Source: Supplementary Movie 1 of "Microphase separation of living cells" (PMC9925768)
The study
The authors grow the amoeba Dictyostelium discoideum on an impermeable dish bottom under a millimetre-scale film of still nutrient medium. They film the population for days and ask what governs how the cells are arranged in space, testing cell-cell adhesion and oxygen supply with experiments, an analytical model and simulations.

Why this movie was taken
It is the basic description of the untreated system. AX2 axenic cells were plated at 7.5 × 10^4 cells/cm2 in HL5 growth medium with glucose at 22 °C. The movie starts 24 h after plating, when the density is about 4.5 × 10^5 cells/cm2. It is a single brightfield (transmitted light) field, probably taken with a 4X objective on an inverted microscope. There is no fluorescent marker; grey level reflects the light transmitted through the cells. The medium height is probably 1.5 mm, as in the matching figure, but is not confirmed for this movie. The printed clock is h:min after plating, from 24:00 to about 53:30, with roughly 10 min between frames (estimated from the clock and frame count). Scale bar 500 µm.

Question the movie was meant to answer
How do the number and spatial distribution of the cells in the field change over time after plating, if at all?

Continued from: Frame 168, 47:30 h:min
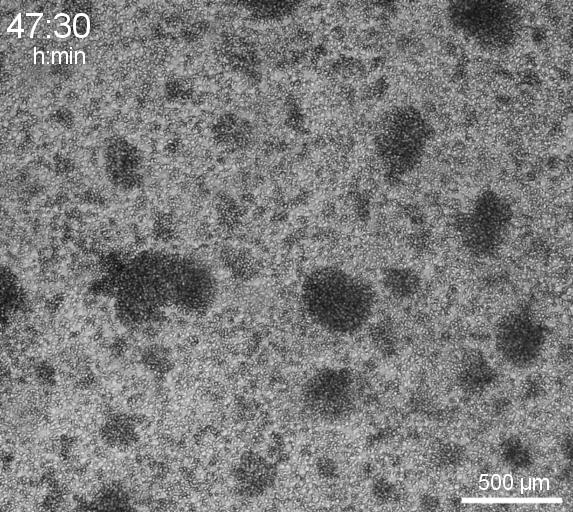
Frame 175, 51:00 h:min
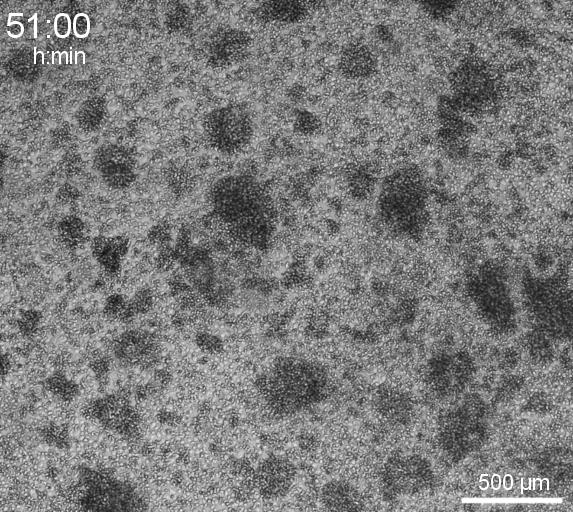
The largest aggregates now lose cells at their rear, interrupting the trend to fewer, bigger bodies that I described at 47:30. The notched mass first rounds up to about 330–400 µm by 48:30, leaving its ragged rear behind. Between 49:00 and 50:00 it and the central mound each advance as a compact body with a broad pale patch behind it, moving at about 4–5 µm/min. The central mound's compact outline falls by nearly half between 48:30 and 50:00 without becoming darker, so its cells have probably left rather than stacked higher; the other shrinks by about a quarter by 51:00. The central mound's patch fades into the carpet; the other's breaks into loose clusters by 51:00. Cells at the rear probably lose contact with the advancing body. Smaller mounds stay dark at 50:00, so a size-related limit, perhaps oxygen shortage beneath thick mounds, fits better than a field-wide cue.

Fusion continues among smaller bodies. On the side that clumped first, a mound and its neighbour form one elongated body by 48:30, round by 49:00; another pair joins by 50:30 into a mound about 250 by 360 µm. Shedding and fusion together could therefore keep aggregate size bounded.

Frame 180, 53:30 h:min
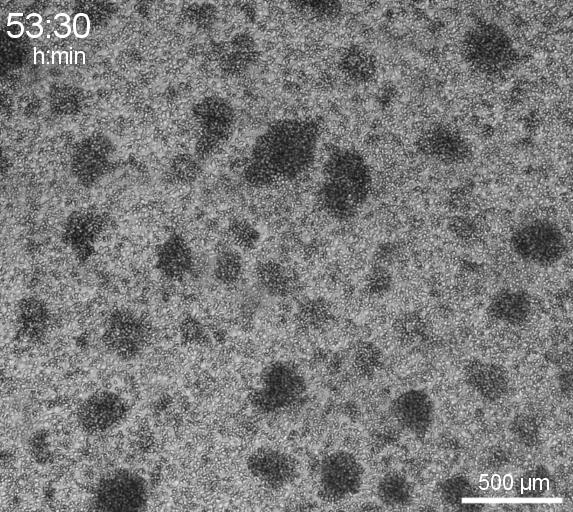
The aggregates still turn over dynamically, now by splitting as well as fusing. Near the upper edge on the side that clumped first, a two-lobed body separates by 51:30–52:00, and its two compact parts end about 500 µm apart, so contact between mounds need not commit them to merge.

Two large mounds in the upper half approach steadily, centres closing from about 800 to 350 µm at a combined 3 µm/min. One is the body left by the shedding notched mass; the other, formed by the fusion at 50:30, absorbs a small neighbour by 52:00, yet they remain narrowly separate. Both are about 250–400 µm across and dark. The central mound that shed cells by 50:00 stays at about half its former area while it moves toward the edge, so what a large body sheds is not quickly regained.

On ground one of the large mounds probably left, loose clusters gather into small mounds, the largest about 170 µm wide by 53:30, again suggesting that carpet or shed cells recycle locally.

Across the movie, a dispersed lawn becomes mobile mounds coexisting with a crowded carpet. Adhesion plus motility can explain the merging; oxygen's role in bounding size remains untested here.

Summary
Dictyostelium amoebae in nutrient medium divide, crawl and probably adhere on contact. At 24:00 they form an uneven lawn of single cells, which largely fills in over the next 7 h or so. Clumps appear at 33:30–34:00 where cells are densest, then come and go in pulses: they loosen by 34:30–35:30, re-form at 36:30, nearly dissolve by 39:00, and return from 39:30, reaching the sparser side by about 50:00. The clock then restarts after 59:30; its even half-hour steps put the end at 113:30 after plating, beyond the range stated in the background.

Aggregates coarsen in two stages. By 05:30 (second clock cycle) their number has fallen by about a third since 54:00, and the side that clumped first is mostly carpet. After a lull to about 14:30, fusion and new assembly enlarge them again until about 20:30–30:00. Later the largest stay mostly at 250–350 µm, spread over both sides. Mounds travel at about 2–5 µm/min, fuse and often round up within an hour, loosen and tighten, shed trailing patches and occasionally split, while small clusters in the carpet renew them. The crowded carpet persists, and no streams or tips appear. Adhesion plus motility can explain merging. In the study's companion movies, EDTA dissolves aggregates within about 11 min, and lowering oxygen to 10% breaks a mound into smaller ones. This supports calcium-dependent adhesion and an oxygen-limited size, although this movie tests neither.

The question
The movie answers the spatial part clearly and the number part only partly. Cell number evidently rises at first: bare floor on the sparser side falls from about 15% at 24:00 to 3% by 31:30, probably by division. Once cells stack they cannot be counted, so later growth, death or a plateau is unknown.

Spatially, the dispersed lawn separates into dense aggregates and a thinner carpet of single cells (33:30–54:00). Coarsening continues, with a pause, until about 20:30–30:00 in the second cycle, while the floor covered by mounds rises from about 13% to 20%. The pattern then stays dynamic and bounded: 30:00, 40:30 and 53:30 all show scattered mounds within a carpet, though individual mounds keep changing. One untreated field cannot establish the cause.

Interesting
1. The first aggregates form and dissolve repeatedly (34:00, 36:30–39:00, 39:30–40:00) before a lasting round begins, and later mounds still loosen and tighten partly in step (39:30–40:00 and 44:00, second cycle). The trigger may be a reversible cue near threshold, perhaps oxygen fluctuating through medium mixing; in the companion oxygen movie a mound fragments at 10% and spreads broadly after 21% returns before compacting. I am confident of the pulses, not of their cause. Replicate fields with oxygen sensors at the dish bottom, with and without deliberate mixing, would test this.

2. Large moving mounds leave pale rear patches that disperse or regather (28:00–31:30 and 49:00–51:00, second cycle), and one lost about half its compact area without regaining it by the end. Shedding could counter fusion and bound size. I am fairly confident of shedding, less so of its role. Sparse fluorescent labelling would measure cell exchange and whether loss scales with mound size.

3. Neighbouring mounds move at different speeds and in opposite directions, and some pass within about 50–70 µm without fusing. This suggests independent motility and contact-dependent fusion. I am confident of the movement, moderately so of the interpretation. Tracking many mounds against a random-walk model, with oxygen imaging and adhesion mutants, would reveal any attraction or steering.

